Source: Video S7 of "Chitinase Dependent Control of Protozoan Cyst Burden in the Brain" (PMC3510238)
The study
Toxoplasma gondii is a parasite that persists in the brain as cysts, whose wall contains chitin. The authors study macrophages in the infected mouse brain and the chitin-degrading enzyme AMCase (acidic mammalian chitinase). In culture, they put cysts purified from infected mouse brains together with mouse bone marrow-derived macrophages and film them.

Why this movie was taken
It is one condition of a comparison of macrophage genotypes and treatments. Cysts (Me49 strain) are cultured with otherwise untreated macrophages from AMCase-null mice; a companion movie uses wild-type macrophages. Single panel, greyscale transmitted light, with no fluorescent marker visible and no labels, clock or scale bar. Images were taken every 10 min at 37°C and 5% CO2. The caption says 16 h, but the file has 87 frames, which at 10 min would be about 14 h, so the exact duration is unsure. Pixel size is not given.

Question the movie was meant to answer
When the macrophages lack AMCase, how do the cells behave around a cyst, and what, if anything, happens to the cyst over the recording?

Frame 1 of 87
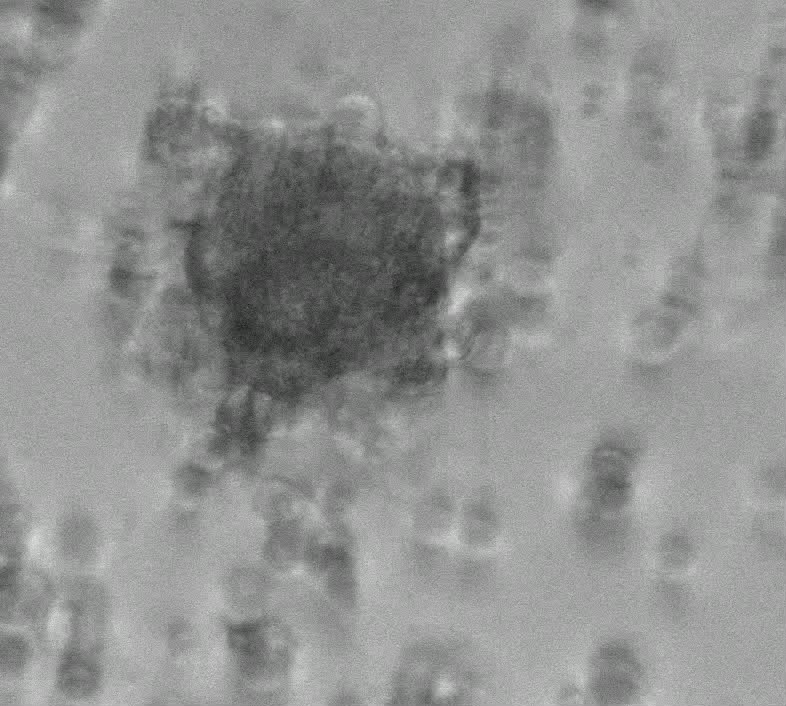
The dark, granular body at the centre is most likely the Toxoplasma cyst, a parasitised host-cell compartment packed with slow-growing bradyzoites. Its density in transmitted light fits hundreds or more parasites scattering light together. In brain, such cysts are enclosed by a glycan-rich wall containing chitin, which shields the bradyzoites and helps them persist for the host's lifetime. Macrophages patrol by crawling, adhere to foreign surfaces, and engulf what they can. This body is several cell diameters wide, too large for one macrophage to swallow, so an attack would have to come from outside, by contact and secreted enzymes. AMCase cleaves chitin; these macrophages lack it, so the experiment asks whether they can still find, hold and damage the cyst without it.

At the start, the cyst looks dense and continuous, with no obvious breach or spill of contents. Its outline is irregular rather than smoothly round: smaller rounded bodies, probably macrophages, already sit against its flanks and lower edge, though brain debris carried through purification could contribute. Other macrophages lie scattered, mostly rounded and not visibly spread. A single frame cannot show whether the contacts are active adhesion or chance settling, and the wall itself is not resolved.

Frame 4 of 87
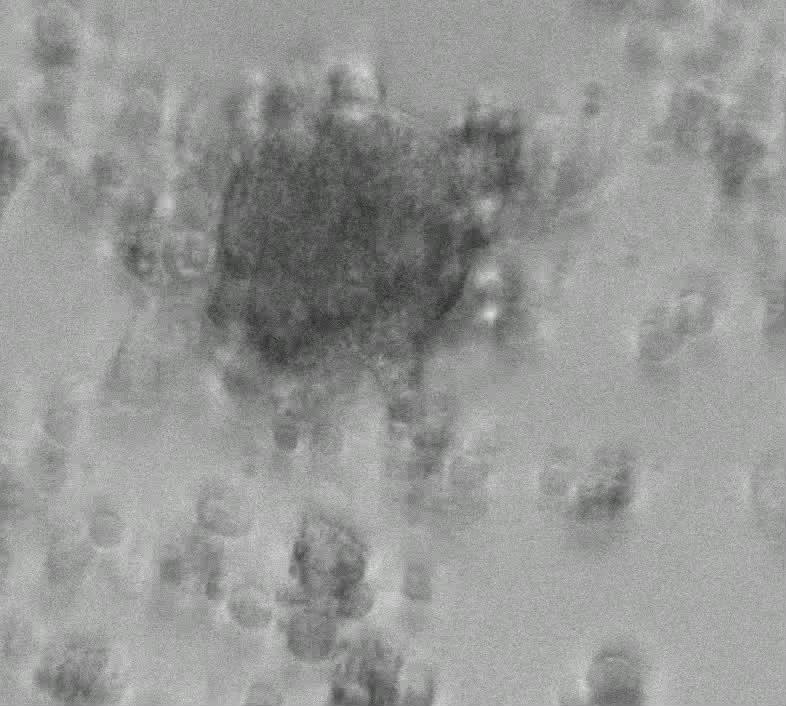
The cells around the cyst keep rearranging, though not all of them need be AMCase-null macrophages. Over about 30 minutes, cells along its left and lower flanks change position at nearly every 10-minute step, while a rounded cell at its upper edge stays in nearly the same place. Some cells may hold on while others probe and move along, by actin-driven crawling and repeated making and breaking of adhesions. Movement alone does not identify a macrophage, however: in the companion film of cysts without macrophages, small rounded bodies carried over from the brain preparation also clump and shift during the first hours. Settling, medium flow and focus changes could therefore account for part of this turnover, and steps this long prevent me from following most individuals.

Below the cyst, several cells now sit in a tight clump, so cells also gather with one another, not only on the parasite. If those on the cyst are macrophages, finding and touching it does not require AMCase. The cyst itself remains dense and continuous. Its lower and left margins look altered, but shifting overlying cells or a slight nudge explain this as well as wall damage, and no contents are visibly escaping.

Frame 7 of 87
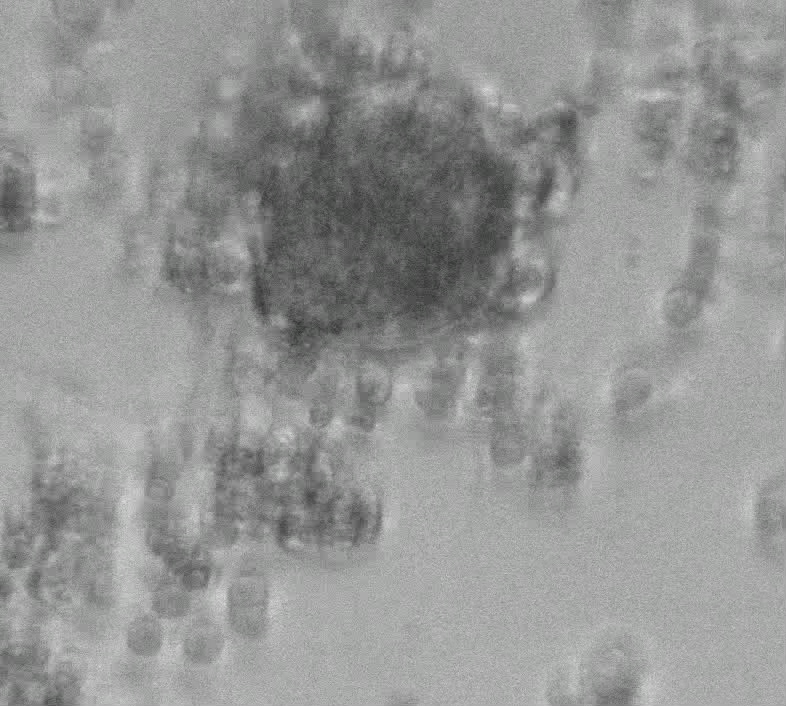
Cells, probably including AMCase-null macrophages, are gathering into a larger group below the cyst while others crowd its upper and right flanks. Over about 30 minutes, neighbouring clumps stretch and join, then the combined mass moves up toward the cyst but stops short of it. Cells in the group evidently stick to one another, and crawling macrophages may carry attached neighbours with them. Attraction to the cyst is possible, but one approach does not establish chemotaxis, and clumps of loose brain cells could also drift together.

The cyst itself shifts sideways, mostly in the last two steps, while a cell far below it stays put, which argues against stage drift. Attached macrophages could be pulling or pushing a loosely settled cyst, although medium flow could also move it. The cyst keeps roughly its size and density, and its lower margin now looks smoother and rounder. The altered margins I noted earlier therefore more likely reflect overlying cells, tilt or rotation than wall loss. Nothing visibly spills out, so contact and jostling have not yet produced detectable damage.

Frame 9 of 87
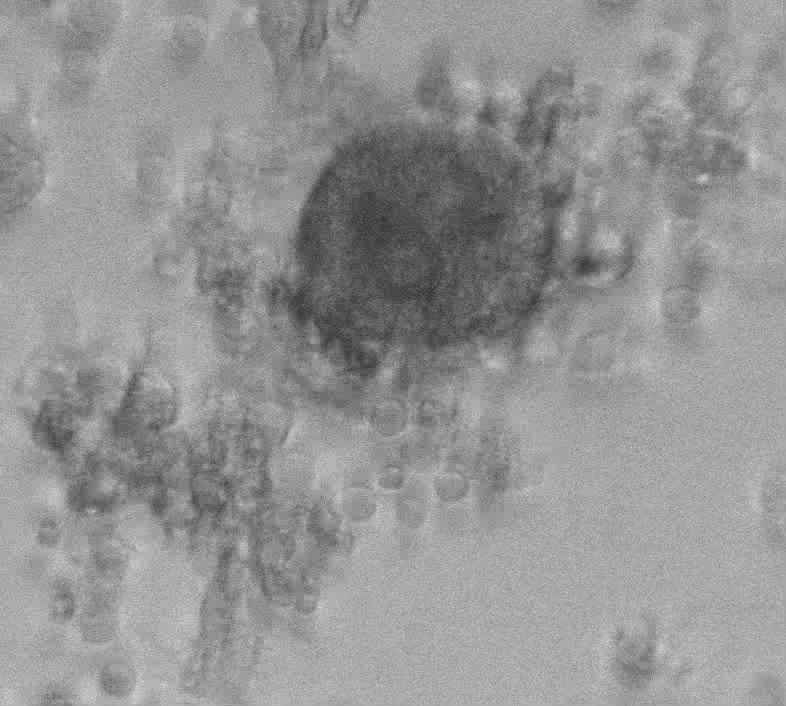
The cyst is still intact, and macrophages have cleared from much of its upper-left side. This exposes a smooth, nearly circular margin there, first partly visible after 10 minutes and plain after 20. A rounded margin fits a wall still holding the packed bradyzoites together. The cyst's width and density barely change, so the lost dark material was probably overlying cells or debris rather than cyst contents; a slight focus change may sharpen the edge. The irregular outline I described at the start therefore belonged largely to the surrounding material.

The cyst shifts further right while a rounded cell to its right stays put, consistent with local pushing or pulling. Another macrophage stays close to its right flank, and others remain at the lower left, so contact is patchy and being remodelled. The group below does not complete its approach: it loosens and spreads into a branching chain to the lower left, which weakens the case for steady attraction. Without AMCase, these cells crowd the cyst without visibly breaching it so far.

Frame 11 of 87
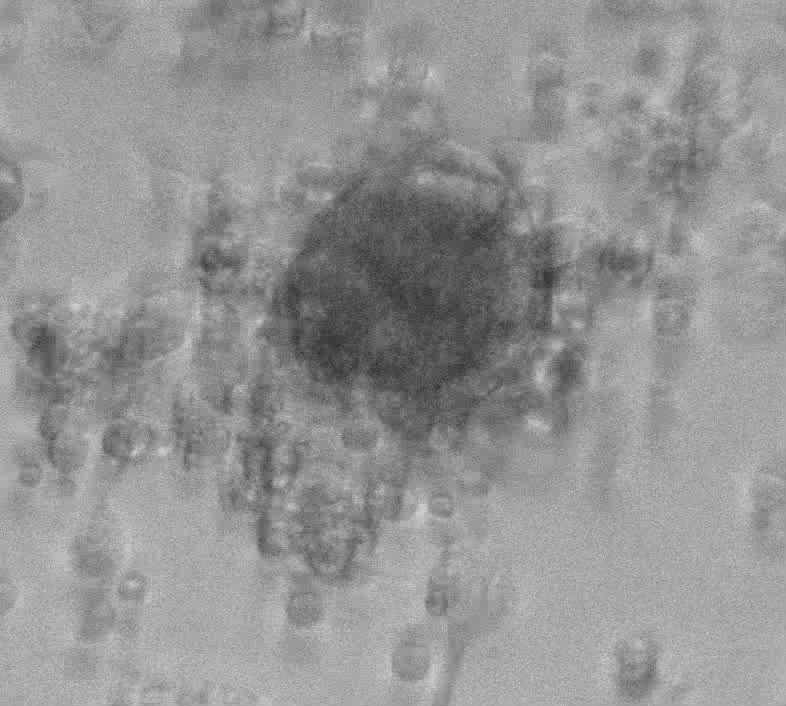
The cyst reverses its earlier drift and is carried or rolled over the 20 minutes, left in the first step and mainly downward in the second, while the isolated cell far below it hardly moves. Local pulling or pushing by attached cells, or rolling, fits better than stage drift.

A thin, curved layer appears along the cyst's upper surface within 10 minutes, and 10 minutes later it lies further to the right. Macrophages that meet a target too large to engulf often flatten against it, using actin-driven protrusions and adhesion receptors, so a spreading cell is one possible reading. The layer could also be wall or membrane lifting away from the dark contents, or a rim revealed as the cyst rolls. This recording doubles objects vertically by about a twelfth of the cyst's width, so a fine line parallel to its upper or lower edge is weak evidence for a separate layer.

Beneath the cyst, part of the loosened chain of cells regroups into a compact clump, and other cells occupy the lower right flank, so recruitment still fluctuates. The dark body keeps roughly its size and density, with no clear escape of parasites.

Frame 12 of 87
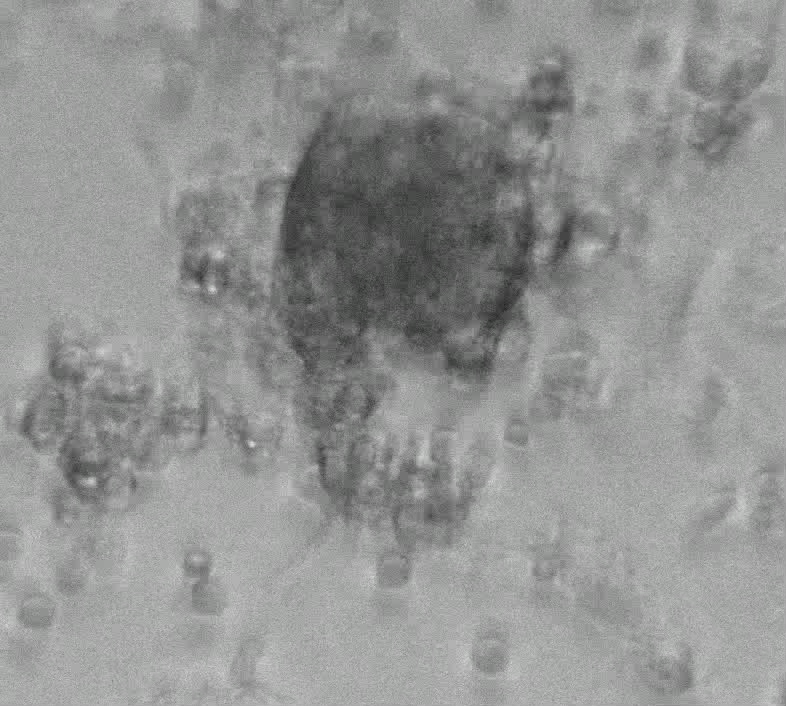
The cyst has shifted or rolled upward, and its lower side now looks uneven for the first time. The left and right margins are sharp and dark, but below them the dense contents end in a notched edge above a pale gap. On the left, a column of cells links the cyst to the macrophage clump beneath. These cells may be tethering or pulling on the cyst. A local opening in the wall is possible, but so is an intact cyst seen at a new angle with cells on its underside. I see no clear escape of parasites.

The thin upper layer is gone within 10 minutes, which favours rolling or a focus change over a macrophage stably spreading there. Several rounded cells below seem to shift rightward together, and the isolated far cell moves that way too. I earlier favoured local pulling over drift; medium flow or drift now looks like a real contributor, though unequal displacements argue against stage movement alone.

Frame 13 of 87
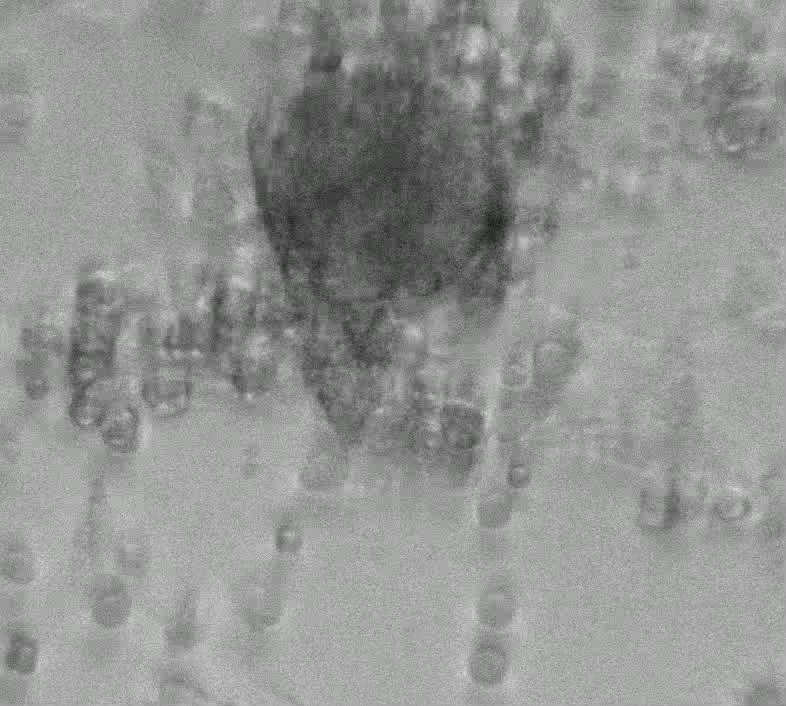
The cyst again shows a rounded lower boundary, so the notched edge I saw 10 minutes ago was more likely a matter of viewing angle or overlying cells than a wall opening. A thin curved line now closes off the dense contents where the pale gap was. The dark body keeps about the same width and darkness, and I see no clear stream of parasites leaving it.

The cyst moves up and to the left, and the cells beneath it rise by a similar amount, still joined to its lower left side by a tapering column. This shared movement fits macrophages physically attached to the cyst. Several rounded cells farther below seem to lie further right instead, so stage drift alone cannot explain it; pulling, rolling and medium flow all remain possible.

More cells now crowd the upper and upper-right margin, and the clump on the left has opened into a looser row reaching toward the cyst. The AMCase-null macrophages are therefore still making contacts around the cyst, without detectable damage to it.

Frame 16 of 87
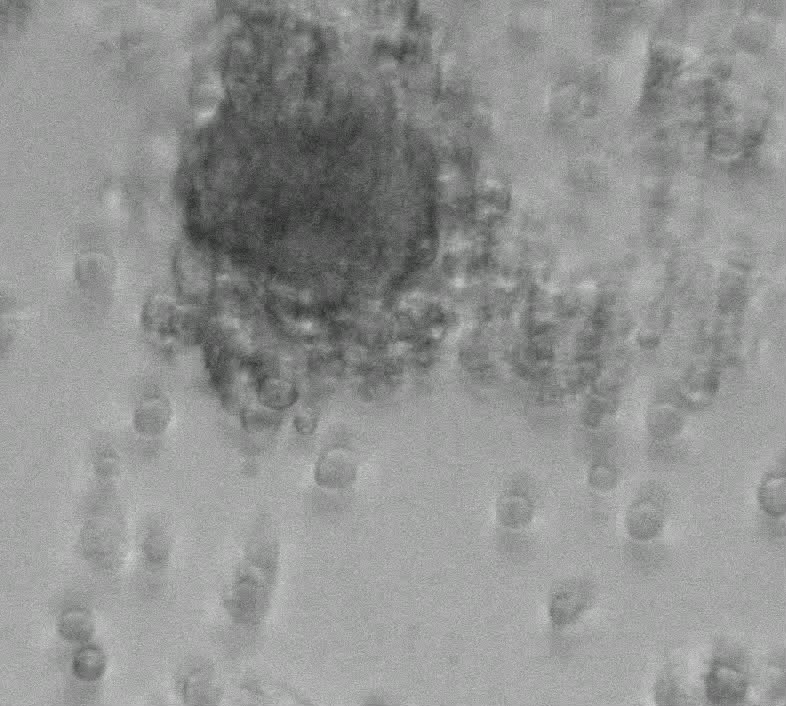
The AMCase-null macrophages now form a broader, more continuous collar beneath the cyst, replacing the single tapering column. Over about 30 minutes the cyst moves steadily left, closing on the clump that lay to its left. By 20 minutes cells fill its lower left side, and by 30 minutes a loose band of cells extends from its lower right. Cell-to-cell adhesion probably helps hold this collar together, but because the cyst moved too, directed recruitment is not proven.

The cyst keeps about the same width and darkness, and its sides stay sharply bounded. Its underside is less clear: finely granular material lies against it after 10 minutes, the lower boundary blurs after 20, and then an angular edge reappears with a curved line below. Macrophages overlapping a rolling cyst explain this best. A small leak or local deformation is possible, but I cannot identify released bradyzoites. Many surrounding cells remain rounded and change position between frames, so flow or weak attachment may still add to the movement.

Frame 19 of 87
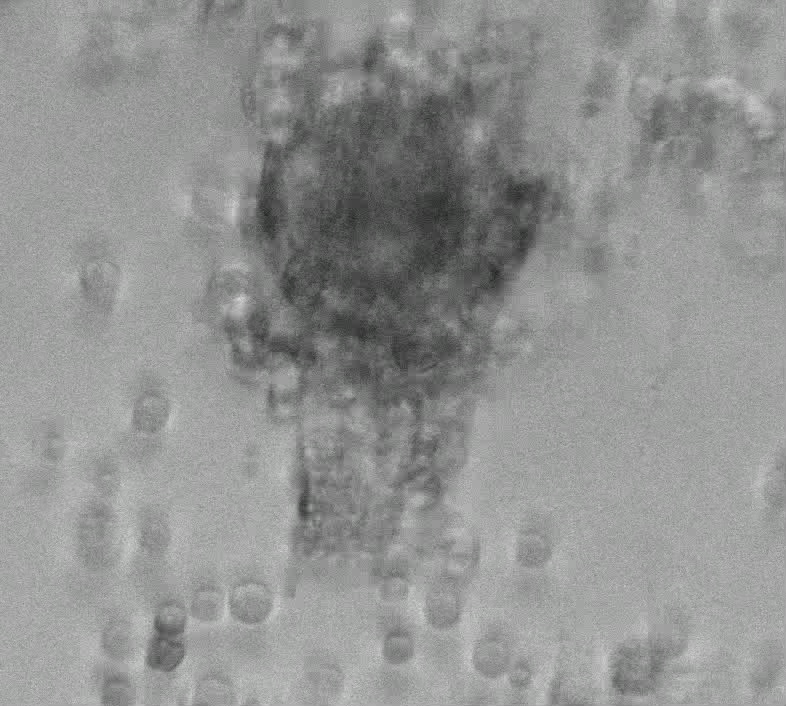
The macrophage collar is rearranging around the cyst as one connected mass. The loose band that trailed from the cyst's lower right still points sideways after 10 minutes, hangs down at 20, and by 30 has become a broad column beneath the cyst. Meanwhile the cyst moves right, mostly in the last two steps, while two rounded cells to its left hardly move. Stage drift therefore cannot explain this; rolling or pulling by adherent cells fits better, with flow still possible.

The column is finely granular, which could suggest released parasites, but a band of similar material was already outside the cyst, so swung-round macrophages and debris are the simpler source. At 20 minutes the dark body is still rounded, with a paler layer along its right side, probably cells wrapping it. Ten minutes later its interior looks more mottled, and an angular dark mass juts from its right flank. That could be overlying cells or the first deformation of the cyst; one frame cannot decide.

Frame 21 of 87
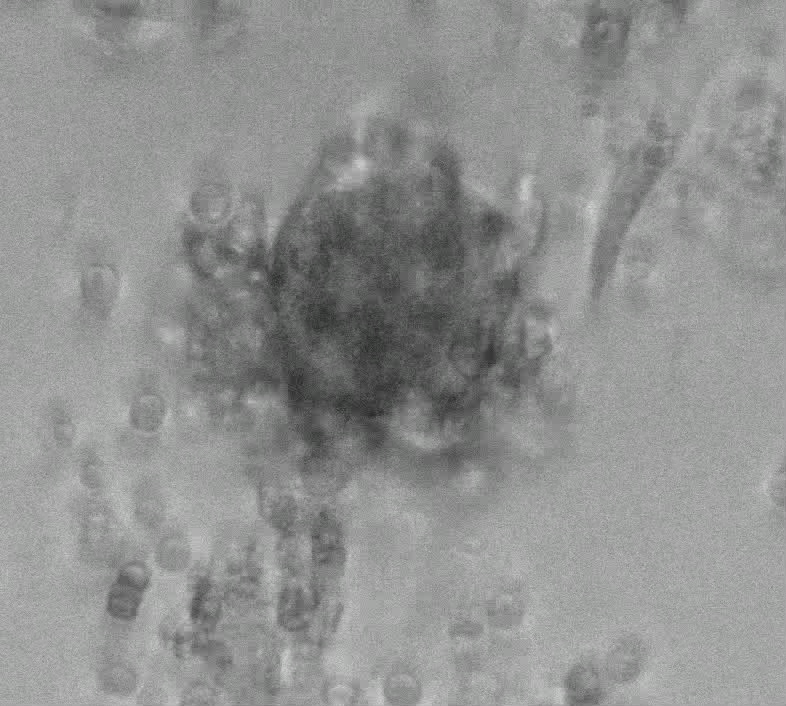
The AMCase-null macrophages are redistributing from the column beneath the cyst to both its flanks, while the cyst moves downward or rolls. After 10 minutes, clusters of cells cover both sides and the column is splitting into strands; after 20, it has frayed into separate, mostly cell-sized bodies trailing below. That supports macrophages and debris, rather than spilled parasites, as the source of its granularity. A rounded cell to the cyst's left stays put, so local forces or flow fit better than stage drift.

The angular mass on the right flank gives way to lumpy, cell-like material, favouring overlying cells over cyst deformation. The cyst remains dense and about as wide, with a smooth left margin again, although its interior is still mottled. A thin edge above the dark contents could be a flattened cell or lifted wall; a similar layer seen earlier was transient.

To the upper right, a long tapered process now extends from the loose group, probably a macrophage spreading or being stretched. I see no clear parasite release.

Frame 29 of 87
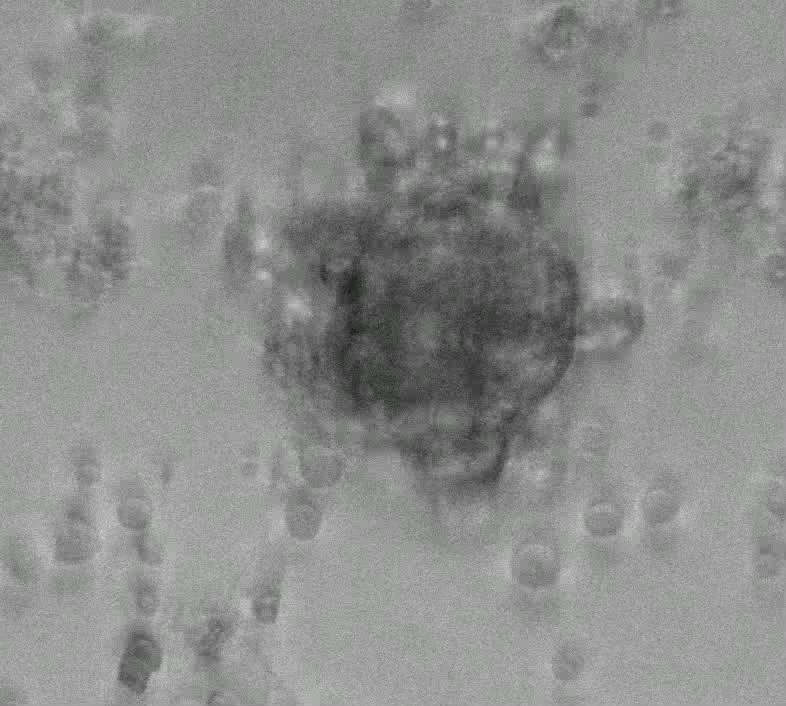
The AMCase-null macrophages stay attached to the cyst in patches but do not build a stable coat over these 80 minutes. One cluster keeps its place on the left flank for about 50 minutes, which fits firm adhesion. By contrast, the granular group below left gathers after 10 minutes, then appears beside the cyst and moves away to the upper left, still holding together. This departure further weakens the case for steady attraction, though flow could carry a bound group. The long process at upper right is not seen after 10 minutes, but elongated bodies recur in that group at 20 and 30 minutes, so some cells there probably stretch or spread repeatedly. A thin strand also runs down from the cyst's underside at 30 minutes, with a thicker stalk there at 50 to 60; either could be a macrophage process under tension.

The cyst drifts slowly right, and a small body on its right flank becomes a conspicuous elongated projection in the last 10 minutes, probably an attached macrophage reaching out or rotating into view.

The dark contents keep about the same width. They look round at 70 minutes, then squarer at 80, with a curved-edged pouch beneath. Rolling and overlying cells remain likelier than sudden collapse, but local wall bulging is possible. I see no clear parasite release.

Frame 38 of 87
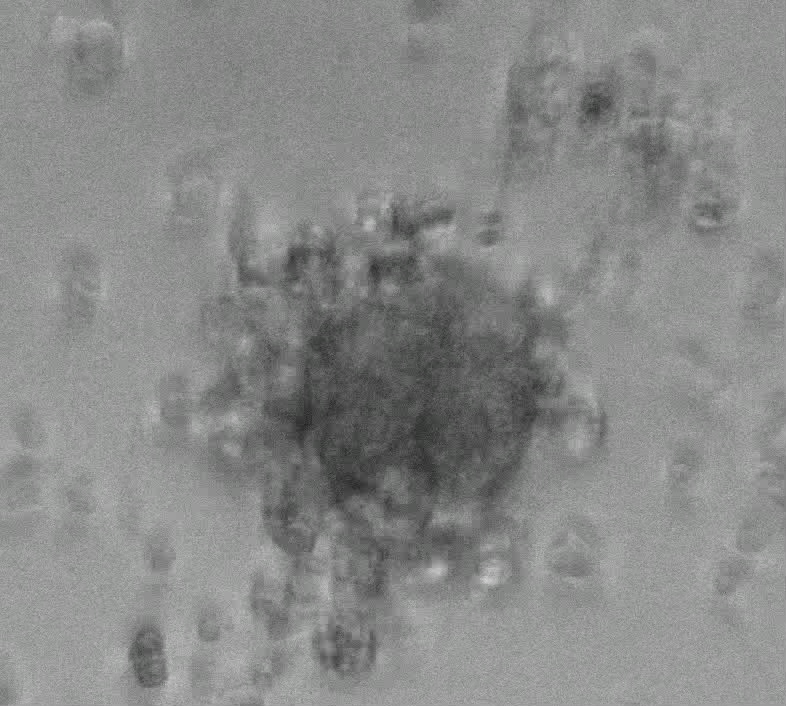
The AMCase-null macrophages now surround more of the cyst, but this coat remains easily rearranged. Within 20 minutes cells occupy the top, both flanks and the underside, and an arm of the upper mass later lengthens into a chain toward the upper right. In the last 10 minutes the cyst drops while that chain stays behind, opening a gap. The cell on the right flank and the granular cluster below move down with the cyst, yet the isolated dark cell at lower left does not. This uneven movement fits firm attachment at some sites and weak or broken contact elsewhere, although flow or rolling could supply the force.

The squarer cyst shape and pouch I noted before resolve into a rounded margin with cells beneath, so bulging now looks unlikely. Pale patches shift within the dark contents, as rolling or focus changes could produce. The cyst keeps its width, and its margin, though blurred at times, is nearly circular again at 80 minutes. I see no clear parasite release: greater contact has not produced detectable rupture.

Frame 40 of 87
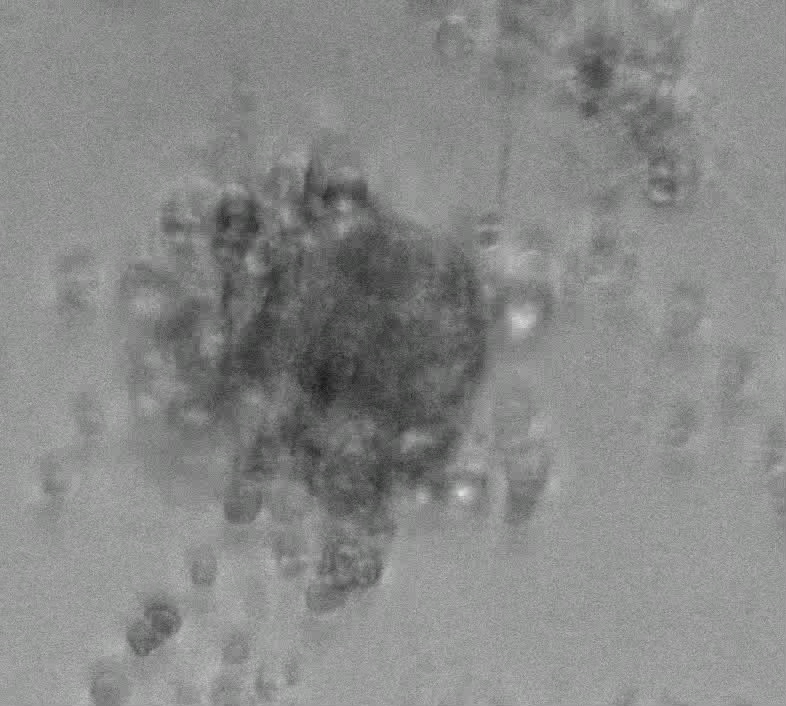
The AMCase-null macrophages and the cyst are moving as a connected assembly, with cells becoming concentrated along the cyst's left side. The cyst rises in the first 10 minutes, then moves left. Meanwhile, the cell on its right flank shifts upward, those on top shift left, and the granular cluster beneath swings slightly right relative to it. Together these movements suggest a partial roll with attached cells carried along, so they need not be crawling over the wall. Medium flow could contribute, since some of the upper-right group and the dark cells at lower left also shift upward in the second step.

The roll briefly exposes a smooth, dark left margin and a thin layer above the contents. Both become indistinct 10 minutes later as cells crowd the left, while the right margin stays rounded and sharp. The bright-spotted underside is probably overlying macrophages. Closer crowding still has not produced clear wall loss or parasite release, though the covered side is too obscured to exclude local damage.

